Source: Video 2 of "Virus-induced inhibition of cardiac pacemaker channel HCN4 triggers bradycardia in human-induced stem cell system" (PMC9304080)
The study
The authors differentiate a human induced pluripotent stem cell line (SFS.1-CVB3ΔVP0-IRES-Venus) into ventricular-like or pacemaker-like heart cells. The line carries a non-infectious variant of Coxsackievirus B3 that is switched on only by doxycycline. They ask how the virus affects pacemaker-like cells and the pacemaker channel HCN4.

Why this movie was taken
It belongs to the basic description of the two differentiated cell types, matured for about 6 weeks and compared for contraction behaviour; no virus induction is mentioned for these videos. The file has no informative caption or label, so which cell type is shown is unsure: pacemaker-like is more likely, ventricular-like is possible. It is a single transmitted-light view of living cells, with no fluorescent marker. The methods give 30 Hz for contraction recordings, with cells taken directly from the 37 °C incubator; whether this file plays at that rate is not stated. No clock or scale bar is visible in the frames supplied.

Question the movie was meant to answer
What is the contraction behaviour of these cells, including its rate, its regularity and where in the field any movement occurs?

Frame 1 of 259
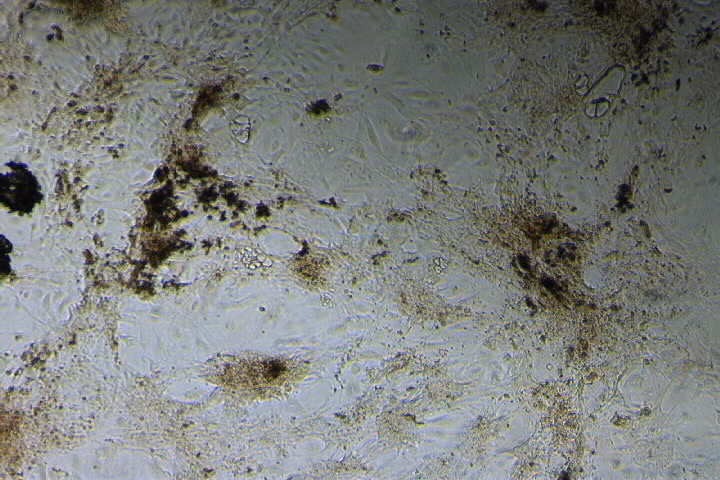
This culture is a patchy sheet of human iPSC-derived heart cells about six weeks into differentiation, more likely pacemaker-like than ventricular-like, though nothing in the frame settles which. Thin, flat, spread cells fill the open areas, and some may be non-muscle cells. Among them lie thicker, granular clusters, some linked by strands of cells; they look dense because thick, granular material absorbs and scatters transmitted light. The most opaque clumps are probably compacted or dead cells and debris.

In pacemaker cells generally, HCN4 current and rhythmic calcium release from internal stores depolarise the membrane between beats until calcium channels fire. Calcium entry then triggers further release, myofilaments shorten, and gap junctions carry the excitation to coupled neighbours. Ventricular-like cells derived from iPSCs often beat spontaneously too, so beating alone would not identify the type. The recording tests how often these cells contract, how regularly, and whether clusters move together. No virus induction is mentioned, so this is probably baseline behaviour.

For now the cells are attached, and fine processes fan out from the compact cluster in the lower part of the sheet, suggesting that it is anchored and perhaps under tension. One frame cannot show whether any cell is contracting or resting. Passive cells and debris may also be tugged by contracting neighbours, so movement alone will not mark its source.

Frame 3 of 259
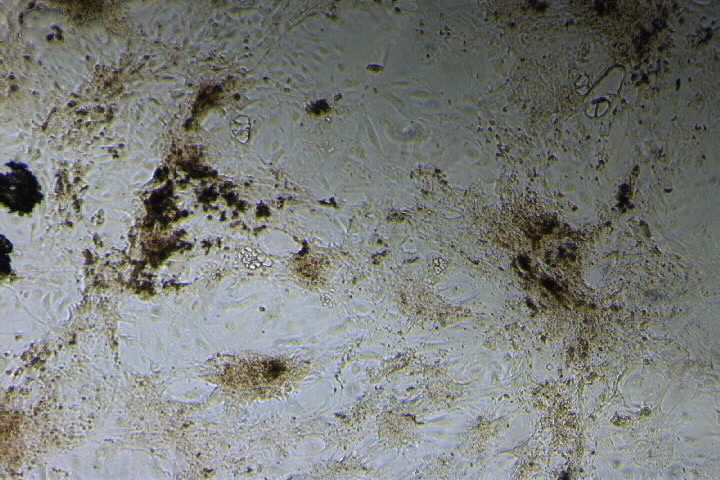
The heart cells in the large granular cluster are probably finishing a relaxation that began before the recording. Over these three frames the granules around the cluster settle outward, away from its centre, by a small distance that shrinks with each frame. Their direction is what marks this as muscle lengthening: the granules move together away from the cluster, while the flat cells of the open sheet and the most opaque clumps stay still. The anchored cluster has hardly moved and appears to be near its rest length.

In relaxing heart muscle generally, calcium is pumped back into stores and out of the cell, cross-bridges detach, and the stretched adhesions and matrix pull the tissue back to length. That would fit here, although transmitted light cannot show the calcium.

If the file plays at the recording rate of 30 Hz, only about 70 ms has passed. One recovering edge does not give a rate or rhythm, but it argues against quiescence: at least this cluster seems to contain contracting muscle. The next shortening, if it comes, should show how long the rest between beats lasts.

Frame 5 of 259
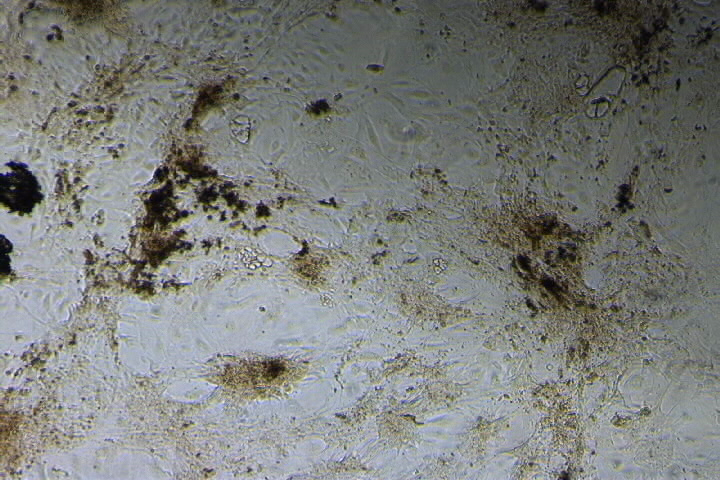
The anchored cluster now contracts, and it does so before the large granular cluster. Its cells draw together, reducing its area by roughly 2%, a change too small to see easily by eye. The granular cells farther along the same side of the sheet, toward the round opaque clumps, shorten at about the same moment, and the upper end of the branched cluster follows. The large cluster across the sheet, which has just reached its rest length, is only beginning to move.

This order means the muscle is not being tugged from one dominant site: the anchored cluster converges on itself while the large cluster is still slack. Excitation probably reached these cells first, calcium rose, and their myofilaments began to shorten. A pacemaker site in or near this part of the sheet, or beyond the field, would explain it. Movement is only an indirect clock, though, because the delay from excitation to visible shortening can differ between clusters.

At 30 Hz about 130 ms has passed in all. The lens-shaped gap keeps its overall shape, so the pull on its border is slight. Whether the large cluster is coupled to this early group should show in whether it follows.

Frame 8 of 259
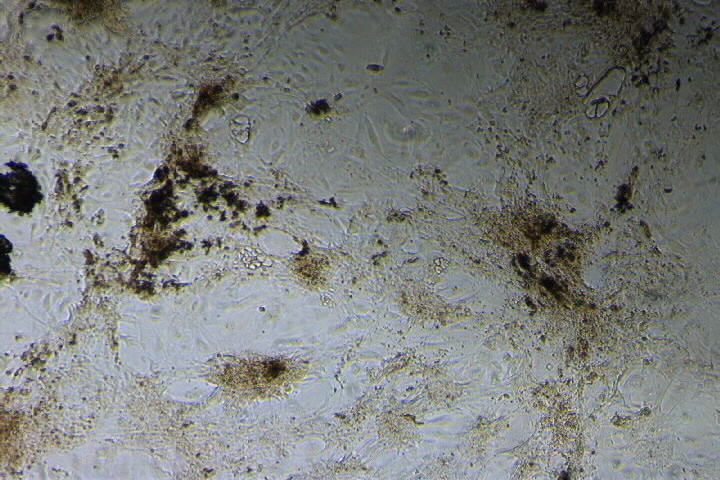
The large granular cluster contracts. Its muscle shortens abruptly between frames 5 and 7 and is now near its peak: the cells converge on the upper part of the cluster, whose area falls by about 7%, and granules from all around are drawn inward by up to about 0.4% of the field's width. The thin granular patch shortens too, by about 5%, just after the cluster. The thin-walled refractile structure beyond the cluster is carried toward it nearly as a whole, so it is probably pulled passively rather than contracting itself.

The convergence separates this from flicker or a stage shift, which would move the open flat cells as well, and those stay put. In heart muscle generally, calcium entry triggers release from stores and myofilaments pull within tens of milliseconds. Here shortening takes about two to three frames, or 70–100 ms at 30 Hz.

The anchored cluster, which shortened about one and a half frames earlier, is already starting to lengthen. The sheet therefore contracts in sequence, about 50 ms apart at 30 Hz, as expected if excitation spreads between coupled islands, although one beat cannot yet prove the link. The round opaque clumps stay still, consistent with dead or non-muscle material.

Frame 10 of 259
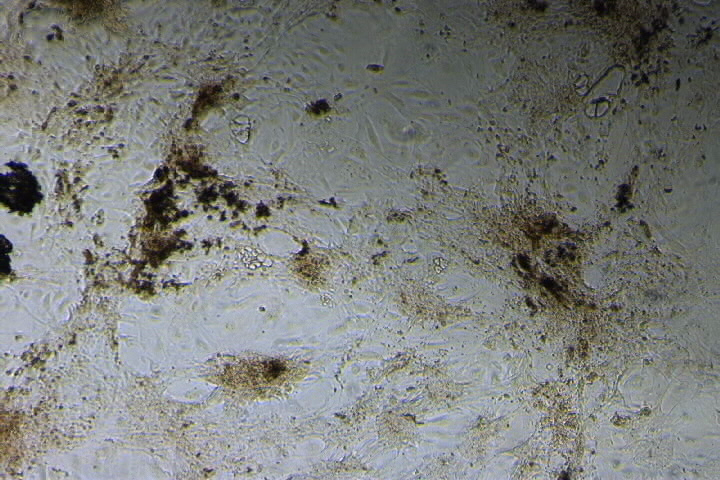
The heart cells are relaxing from the first beat seen whole. The large cluster has lost more than half of its shortening since its peak two frames ago, and the granules around it are moving back outward along the paths by which they were pulled in. The granular patch, which contracted slightly later, is also later to lengthen, while the anchored cluster on the other side has almost returned to rest.

Relaxation in the same order as contraction suggests that each island runs its own calcium cycle after being excited in turn: calcium is cleared, cross-bridges release, and elastic matrix and adhesions restore length. A purely passive tug from one island would instead make its neighbours move with it and stop with it.

In the large cluster the contraction lasts about four frames at half height, roughly 140 ms at 30 Hz. That is brief for human heart cells, and may mean either that these cells cycle calcium quickly or that the file runs faster than life. The cluster stands at about the same point in its relaxation as at frame 1, nine frames earlier. If that is a full cycle, it would be about 0.3 s at 30 Hz, but one interval does not establish a rhythm.

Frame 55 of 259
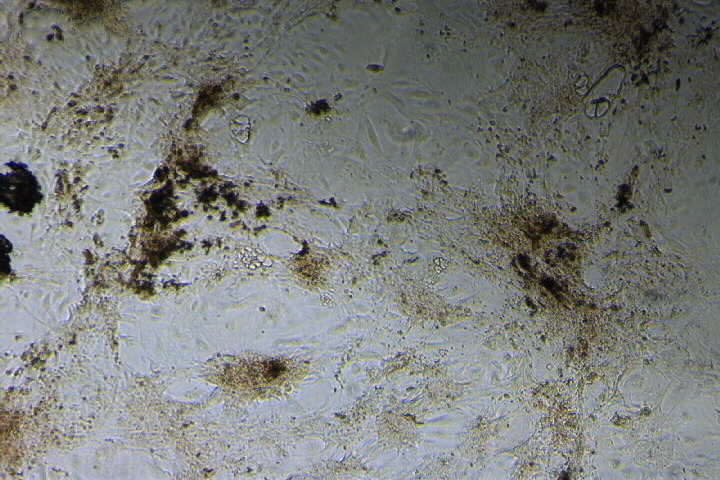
The heart cells beat steadily. Five further contractions of the large cluster have begun since the last note, at about frames 15, 24, 33, 42 and 51, and at this frame it is again about half relaxed. The interval is close to 9.05 frames each time, with no skipped or extra beat. Each beat reaches the same extent, and the cluster returns to the same rest length between them, so adhesions and matrix restore it fully.

At 30 Hz this would be about 3.3 beats per second, or nearly 200 per minute. That is fast for human cells: iPSC-derived pacemaker clusters have been reported at 70–90 per minute [PMC5644063], and pacemaker-like cells from another protocol cycle at about 500 ms, near 120 per minute [PMC9553210]. Either this culture is unusually fast or the file plays faster than it was recorded, so the interval in frames is the safer measure.

The anchored cluster leads every beat and the granular patch follows, one for one. Such fixed pairing is what electrical coupling through gap junctions would give. Separate pacemakers with slightly different rates would be expected to drift apart.

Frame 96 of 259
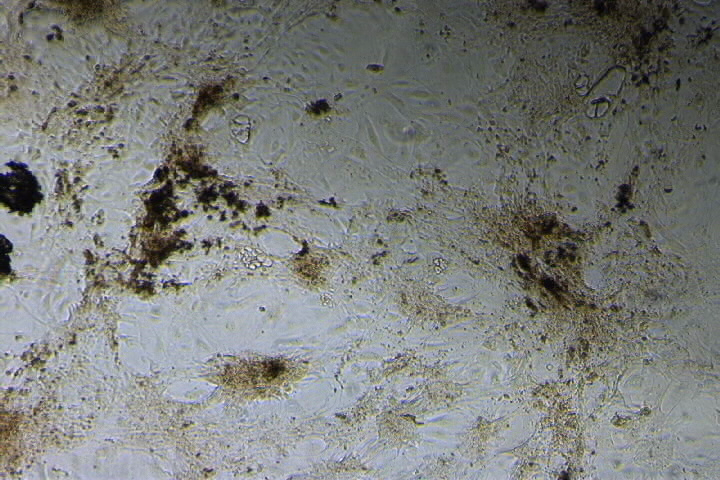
The heart cells keep the same rhythm. The large cluster contracts at about frames 60, 69, 78 and 87, and is now shortening into its next beat, already about 40% of the way to its peak. The anchored cluster has shortened ahead of it again. The interval remains about 9.1 frames, close to 3.3 beats per second if playback is at 30 Hz, without a pause, pair of early beats or change in extent.

Between beats the large cluster stays near its rest length for only about three frames, roughly 100 ms at 30 Hz, so the muscle is reactivated soon after calcium has presumably been cleared. In pacemaker cells generally, HCN4 current and spontaneous calcium release speed the depolarisation that ends this pause. A short, constant pause would fit strong automaticity, but movement does not report which current drives it.

The flat cells in the broad open area remain still while the islands around them contract. They are probably non-muscle or carry too little myofilament to shorten visibly. They may still pass current between islands if gap junctions connect them, and the granular strands offer another path.

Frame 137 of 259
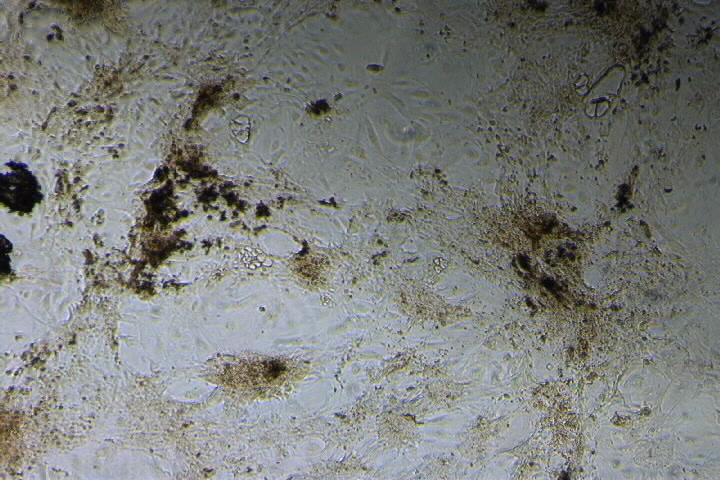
The heart cells complete five more beats at the same interval, with the large cluster beginning to shorten at about frames 96, 105, 114, 123 and 132, and it is now in the later part of relaxation. Shortening reaches the same extent each time. Stable force of this kind suggests that calcium stores refill enough between beats, despite the short rest, and that relaxation is complete rather than giving way to contracture.

The movement is not an imaging rhythm: it converges on particular muscle islands, reverses with each beat, and is absent from the open flat cells in the same frames. The strongest convergence remains in the upper part of the large cluster. The granular patch shortens a little later, while the upper end of the branched cluster shortens earlier by about half a frame. The rest of the branched cluster moves very little, probably because its dense opaque material is stiff or no longer muscle.

About 4.5 s has passed at 30 Hz. The islands have stayed locked one to one throughout, so a single rhythm probably drives the field, from a pacemaker site among the early islands or outside the view.

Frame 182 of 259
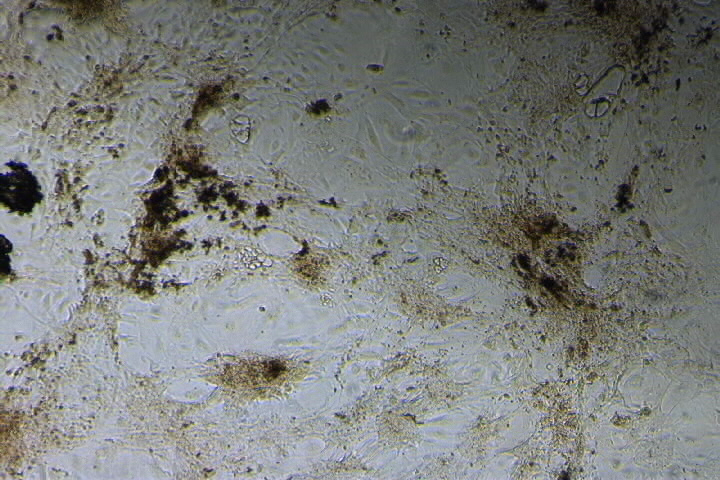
The heart cells go on beating without a change in rate or strength. The large cluster contracts five more times, from about frames 141, 151, 160, 169 and 178, and is now relaxing. The granular patch takes part in each beat, shortening just after the cluster and lengthening later. It behaves as muscle in its own right, because its cells draw together instead of only sliding toward the cluster.

The anchored cluster is again about one and a half frames ahead, near 50 ms at 30 Hz. That lead has scarcely varied from beat to beat, which argues for a repeatable conduction path between the islands. A slower local rise of force in the large cluster could account for part of it, and only voltage or calcium imaging would separate the two.

About 6 s has passed at 30 Hz. Such even intervals fit a well-coupled network in which many cells share one pacemaker rhythm. In the intact sinus node, coupling likewise averages out the irregular firing of single cells. Regular beating alone does not identify these as pacemaker-like, since ventricular-like cells from iPSCs can also beat regularly.

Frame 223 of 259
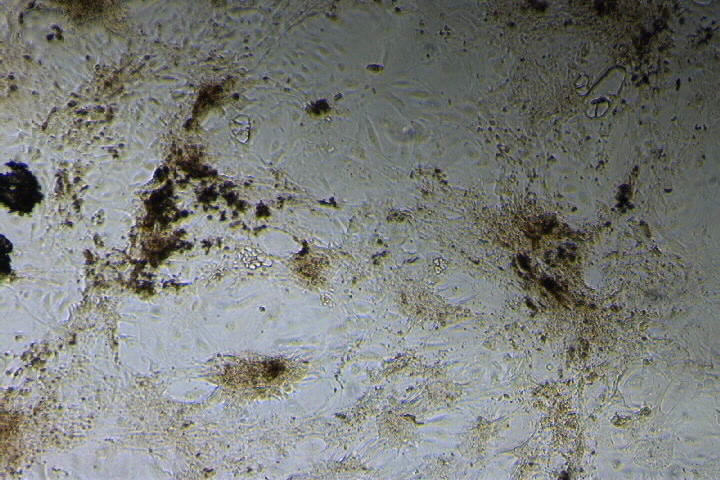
The heart cells hold their rhythm through four further beats, at about frames 187, 196, 205 and 214, and the large cluster is now shortening into another, about 40% of the way to its peak. The granular patch looks softer in some frames than in others because its cells are drawn together and released with each beat, so this is muscle movement and not fading of the cells.

The refractile cells above the patch are pulled toward the large cluster each time and then return. They lie in its line of traction and are probably passengers, as is the thin-walled structure on the far side, which is drawn toward the cluster from there. The large cluster therefore acts as the main load-bearing muscle of this part of the sheet.

About 7.4 s has passed at 30 Hz. Cooling outside the incubator would be expected to slow pacemaker firing, but the interval is still close to 9.1 frames, so any cooling has had almost no effect in this time. The islands remain coupled one to one despite the flat cells and opaque material between them, so the sheet's patchiness has not blocked excitation.

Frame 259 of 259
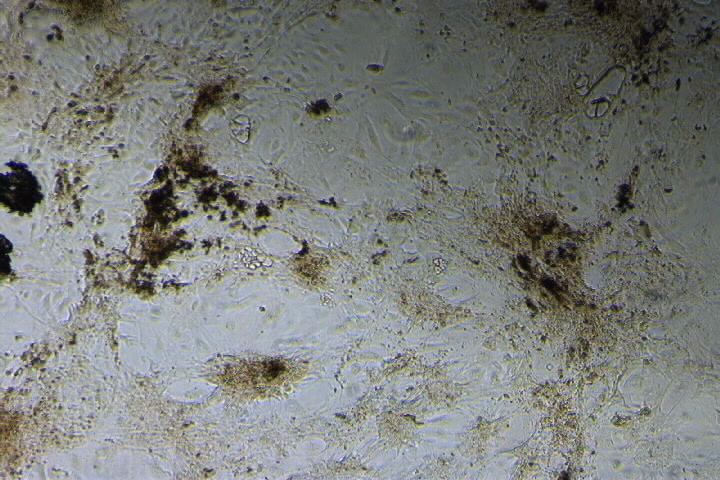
The heart cells end the recording still beating, with no slowing that matters and no loss of strength. The large cluster contracts at about frames 223, 232, 241 and 250, and its muscle is just starting to shorten again in the last frame. The clumps in it look different from frame 1 because the cluster is at another point in its cycle, not because the tissue has changed.

In all, 28 contractions of this cluster begin and reach at least half height, at a mean interval of 9.07 frames. Single intervals differ from that by only about 0.04 frame, and the interval lengthens by about half a percent from start to finish. At 30 Hz that is 0.30 s, about 198 beats per minute, with variation near the limit of what this frame rate can resolve.

So steady a rhythm, with a short rest and a constant order of islands, fits a coupled network driven by strong automaticity. This is what one would expect of pacemaker-like cells, but it does not exclude fast ventricular-like cells. The absolute rate also depends on whether the file plays at true speed, which nothing in the picture confirms.

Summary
Heart cells derived from human iPSCs lie in granular islands and strands within a sheet of flatter cells, and the islands beat together throughout. The large cluster contracts 28 times in 259 frames, at one beat every 9.07 frames. Each time its cells converge, reducing area by about 7%, and granules, refractile cells and a thin-walled structure around it are pulled inward and released. Shortening takes two to three frames, the contraction lasts about four at half height, and the cluster then rests for about three. Its extent varies by only a few percent, with full return to rest length and no detachment or contracture.

The granular patch (about 5%), the upper end of the branched cluster, the anchored cluster (about 2%) and the granular cells toward the round opaque clumps join every beat. The flat cells of the open area and the most opaque clumps hardly move. In such cells generally, pacemaker currents and calcium release trigger calcium entry, myofilaments shorten, and gap junctions carry excitation onward. The movement fits this, but does not show voltage or calcium.

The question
The movie answers rate, regularity and place, apart from the true clock. At 30 Hz the rate is about 198 beats per minute, and the rhythm is almost metronomic: single intervals differ by about 0.04 frame (0.5%), with no pause or early beat. This rate exceeds the 70–90 per minute reported for iPSC pacemaker clusters [PMC5644063] and the roughly 500 ms cycle of other pacemaker-like cells [PMC9553210], so the file may play faster than life.

The study's companion movie, unlabelled too, makes a useful comparison if both play at the same speed. Its cells beat about every 14.7 frames, with longer flat rests and one gap of 23.5 frames. Faster beating in this culture supports pacemaker-like identity, since pacemaker-like cells beat faster than ventricular-like ones in the same laboratory's hands elsewhere [PMC9553210]. One field of each is not proof.

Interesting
First, the anchored cluster and the granular cells toward the round opaque clumps shorten about one and a half frames (50 ms at 30 Hz) before the large cluster, in every beat. Excitation probably arrives there first and spreads along a fixed path. Confidence is high for the order of movement, moderate for conduction as the cause; voltage or calcium mapping, or a gap-junction blocker, would test it.

Second, the islands stay locked one to one although flat, still cells and opaque material lie between them. Either muscle strands or electrically coupled flat cells must link them, or they are paced from outside the field. Troponin and connexin staining, or cutting a strand, would separate these.

Third, a blurred ring-shaped body drifts steadily from beside the branched cluster past the opaque clumps and leaves the field by about frame 200. It never reverses with the beat, so it is probably a detached cell or debris carried by medium flow. A motion trace taken only along its path would show this single transient and miss the heartbeat. Confidence is moderate to high; refocusing above the sheet would test it.

